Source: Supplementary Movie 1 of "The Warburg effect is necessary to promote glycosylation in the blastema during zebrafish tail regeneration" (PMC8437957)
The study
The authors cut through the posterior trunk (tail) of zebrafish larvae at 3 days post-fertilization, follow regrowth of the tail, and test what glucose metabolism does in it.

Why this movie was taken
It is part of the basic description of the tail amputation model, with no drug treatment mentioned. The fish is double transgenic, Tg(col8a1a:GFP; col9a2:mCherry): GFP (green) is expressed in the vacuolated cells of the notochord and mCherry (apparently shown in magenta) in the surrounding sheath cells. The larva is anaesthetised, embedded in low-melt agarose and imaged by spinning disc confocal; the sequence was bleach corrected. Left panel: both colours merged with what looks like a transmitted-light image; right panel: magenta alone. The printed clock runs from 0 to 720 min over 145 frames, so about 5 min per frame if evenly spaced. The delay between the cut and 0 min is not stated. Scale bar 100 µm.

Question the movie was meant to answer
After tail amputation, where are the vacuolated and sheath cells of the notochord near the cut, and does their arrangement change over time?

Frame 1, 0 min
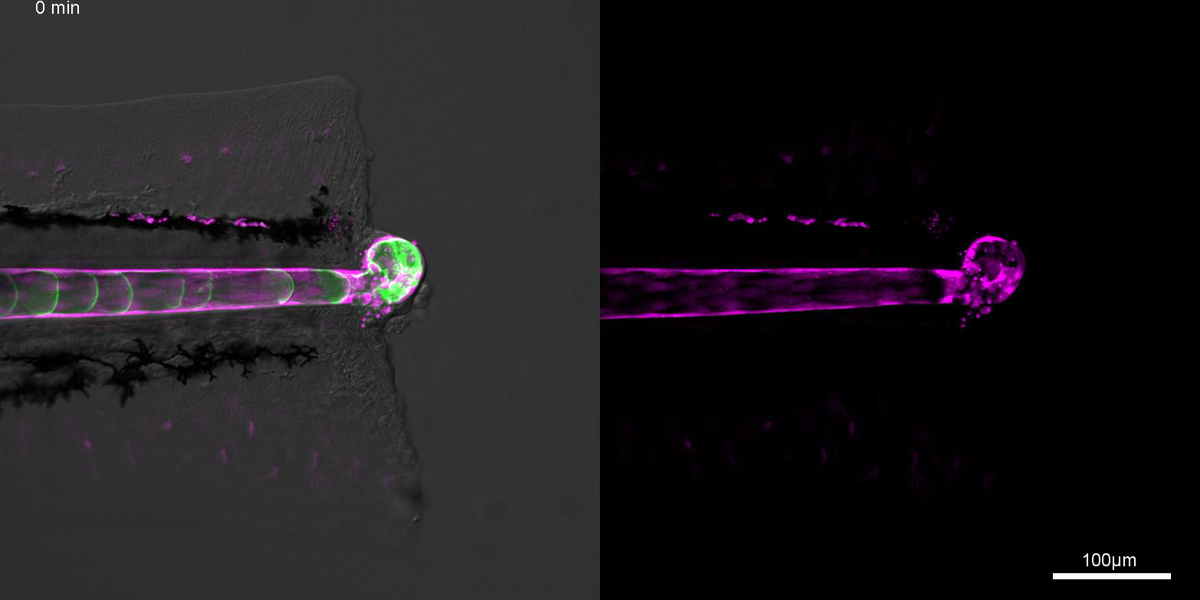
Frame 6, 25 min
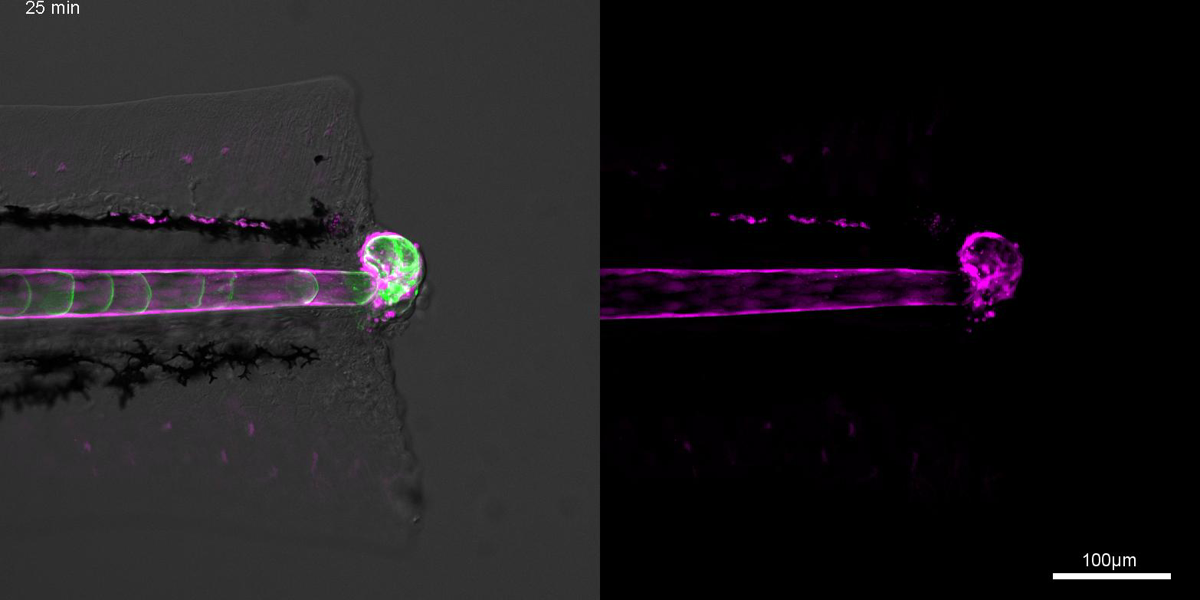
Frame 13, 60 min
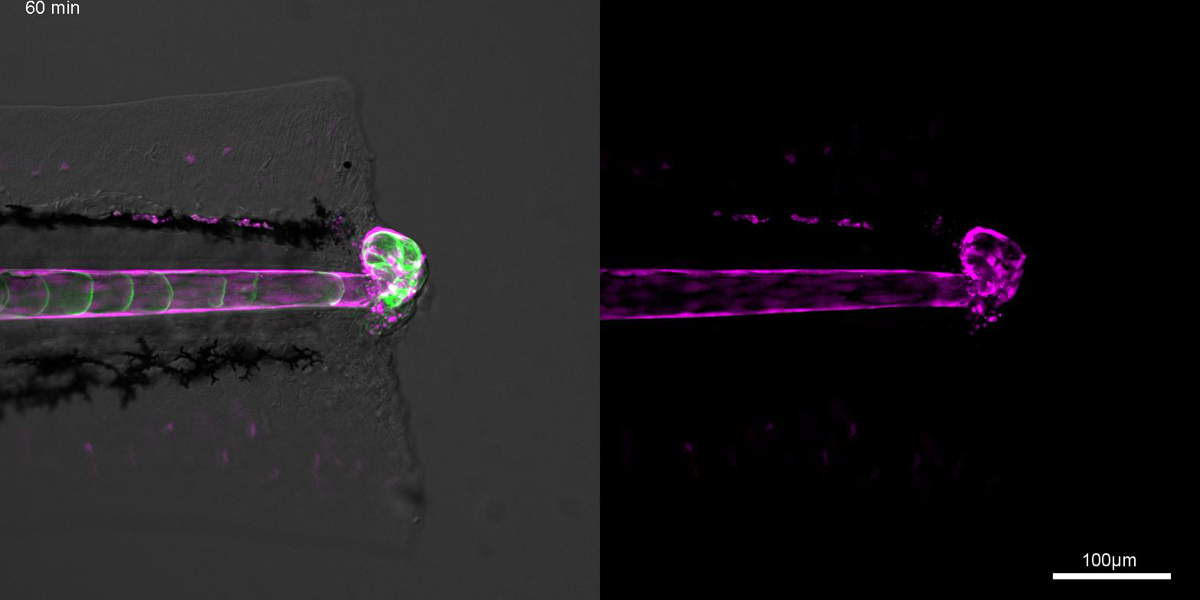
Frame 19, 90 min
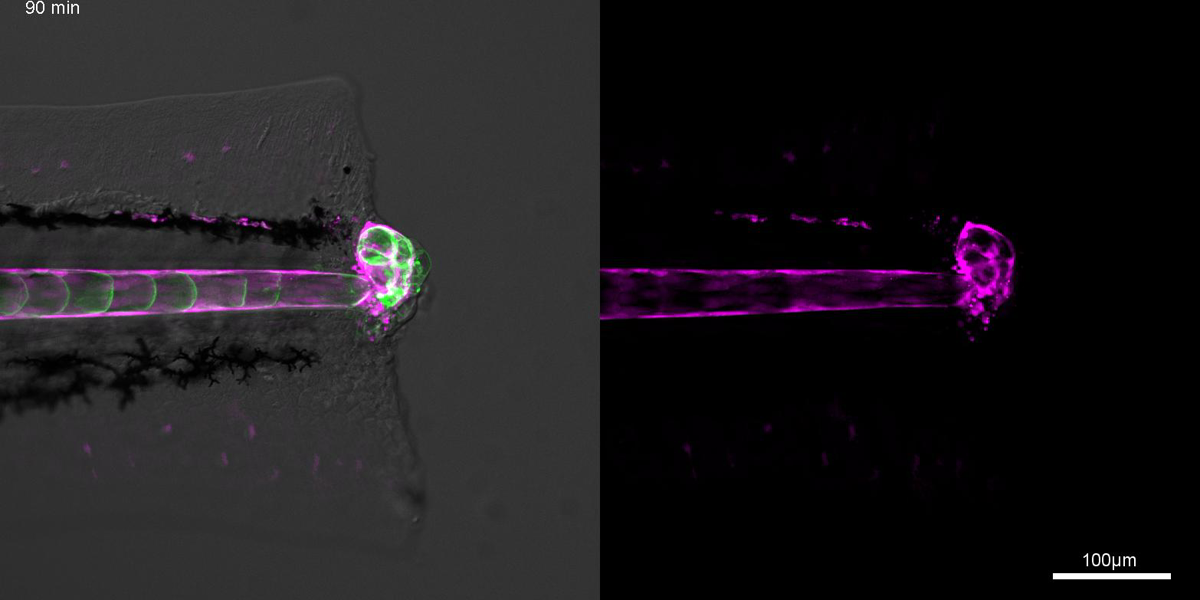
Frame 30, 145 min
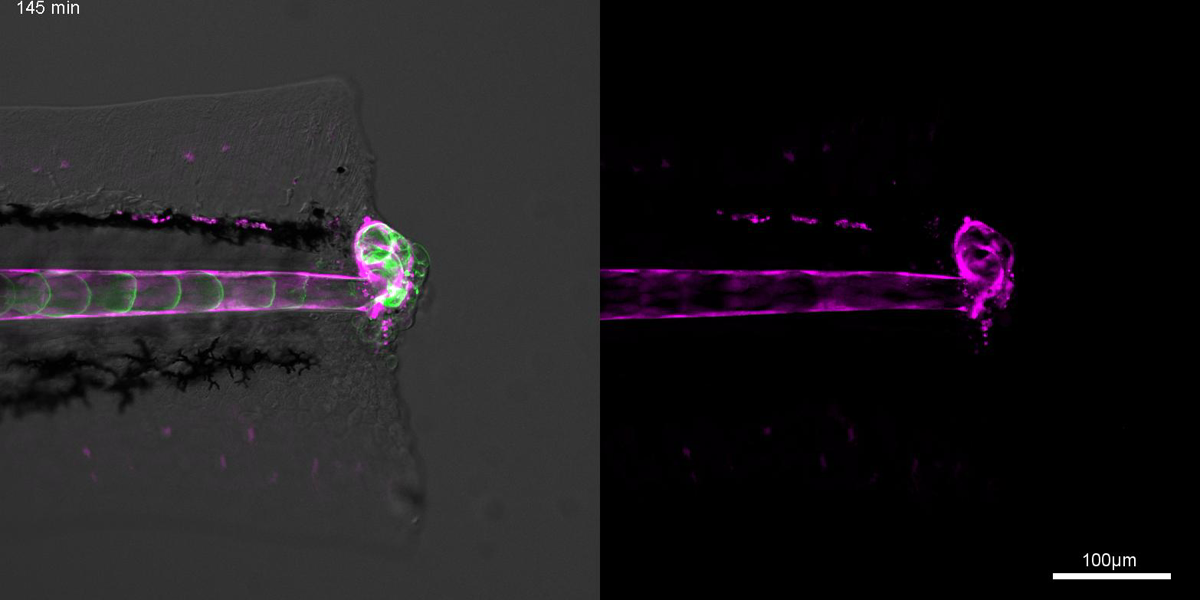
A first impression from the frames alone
The labelled sheath layer slides out with the vacuolated cells, so the slip plane must lie outside it. Seen: mCherry-rich and mCherry-poor zones, on the flanks as well as across the rod, travel toward the cut with the GFP-lined boundaries, while pigment and fin tissue barely move. One boundary travels almost 250 µm. Known: sheath cells normally form an epithelium attached to a thick perinotochordal matrix. Inference: the sheath epithelium detaches from its matrix and is carried out, or the matrix tube moves too. A pulled-out core, rather than a leaking tube, would change which cells remain to rebuild the notochord.

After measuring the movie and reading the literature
Cut notochord slides out with its cell lining
In one larval zebrafish with a cut tail, the notochord's large inner cells slid up to about 245 µm toward the wound in 12 hours, and the thin cell layer around them mostly travelled with them while the rod's outline and nearby tissue stayed put, although on the belly side the layer fell behind later on.

Three things are untested: the matrix carried no label, no sheath patch was marked by photoconversion, and there is one fish. One measurement also narrows the first reader's claim, the late ventral lag below.

The notochord is a stiff rod of large vacuolated cells, wrapped by an epithelium of sheath cells and then a tough matrix. A cut tail lets cells out into a bead. Which layer slips past which?

The vacuolated cells clearly move: 10 of 10 tracked GFP boundaries advance, the longest by 245 µm, slowing from about 3 to 1 px per 5-min frame. Pigment, fin and flanking tissue stay within about 0.25 px/frame.

The sheath pattern goes with them. A fixed layer squeezed by passing vacuoles could fake this as travelling rings, so I removed each cross-section's mean. What remained still matched itself ten frames later when carried with the GFP boundaries, in 39 of 39 frame pairs above a shuffled-position null. Following single mCherry peaks without assuming a direction gave 133 of 203 tracks keeping at least three quarters of core pace, 47 intermediate and 23 near still, with 111 lost; pigment gave 0 of 118. These tracks are not independent cells.

The agreement is best in frames 33-72 (51 of 59). In frames 73-145 it falls to 65 of 115. The ventral flank is weakest: 16 of 39 keep pace and 12 look still, in line with its lower band speed (0.5-0.8 against 1.0-1.3 px/frame). Either the sheath partly slips or anchors there, or edge blur and peak-hopping mislead. The early dorsal flank is poorly resolved (3 of 8). So this is not shown to be one rigid plug throughout.

Stepping outward, mCherry at the rod edge moves near core speed, while texture 2.5-5 µm outside is still. The main slip is therefore at or outside the sheath cells. The taper stays within about 5% in space while contents pass through and narrow from, for example, 41.5 to 28.8 µm. This favours a matrix tube that stays, without excluding one that stretches.

The source paper says both cell types reach the bead with architecture kept; its six main figures and relevant supplements show stills only. Romero et al. already describe notochord cells leaving the notochord sheath. Extrusion is known. Left as new, in ten searches, are where the slip lies, how far from the wound sheath cells take part, and the possible late ventral lag. Cause, whether pressure, pulling or crawling, is untested.

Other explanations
1) Fixed sheath layer thinned and thickened by passing vacuoles: would give rings only. Against: pattern with ring mean removed travels (39 of 39 pairs above null). For: 23 of 203 peaks look still, mainly ventral and late, so a part could be anchored there. As the whole account, about 5%.
2) Matrix tube slides too, against muscle and neural tube: not excluded, since static texture is 2.5-5 µm out and matrix is unlabelled. Against: outline fixed in space; a rigid tapered tube would carry its wide end backward. A stretching tube, or an outline held by neighbours, fits too. About 25%.
3) Sheath cells crawl at their own rate, or a partly anchored sheath is dragged: the ventral late lag (0.5-0.8 against 1.0-1.3 px/frame) fits partial slip. Alternatives for that lag: blur with the static edge, peak-hopping of the simple linker, focus change. Crawling as main cause about 5%; partial ventral slip being real about 55%.
4) Bleed-through, drift, bleach correction: thin GFP arcs absent from magenta; pigment control 0 of 118 moving. About 2%.
5) Thin uniform static sublayer: patternless, so invisible; flank 2nd-percentile brightness is 14-28% of the 98th. A minor one is possible.

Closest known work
Nearest: PMC6167316 (Romero 2018, opened by passages): 'notochord cells move out of the notochord sheath', probably forced from a tube by trunk contraction (4.4%). Same extrusion; the passages do not separate sheath cells from sheath matrix or track sheath cells.
PMC8437957 (source, opened): both cell types reach the bead with architecture kept. What is left as new after these two: sheath-cell pattern hundreds of micrometres from the cut moves with the core, the slip lies at or outside that layer, and the ventral side lags late.
PMC5811212 (opened by passages): needle injury; sheath cells migrate in and seal a gap over 72 h; different injury and local cells.
PMC6309551 (opened by passages): amputation protocol and anatomy, no motion.
PMC13193012 (opened by passages): calls the bead an injury-induced extrusion; no sheath kinetics.
PMC4074850 (Xenopus; opened, no match).

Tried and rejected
Outer-edge kymographs: near-vertical steps came from whole-pixel edge tracking; smoothed edges used in a check. Contrast step at frames 30-31 is display or focus, not an event. Whole-movie en-bloc plug: narrowed after checks. Flank match at 20-frame lag in frames 1-29 favoured no movement (top flank 0.44 still against 0.16 moving, 3 pairs), which counts against the reading but is weak. Face pattern without ring mean at 30-frame lag in frames 32-75: 0.14 still, 0.10 moving, 5 pairs, uninformative. Volume budget: 193,000-270,000 µm³ passes fixed points while the bead goes from 119,000 to at most 148,000, then 92,000 µm³; sphere and threshold assumptions are too rough to claim volume loss.

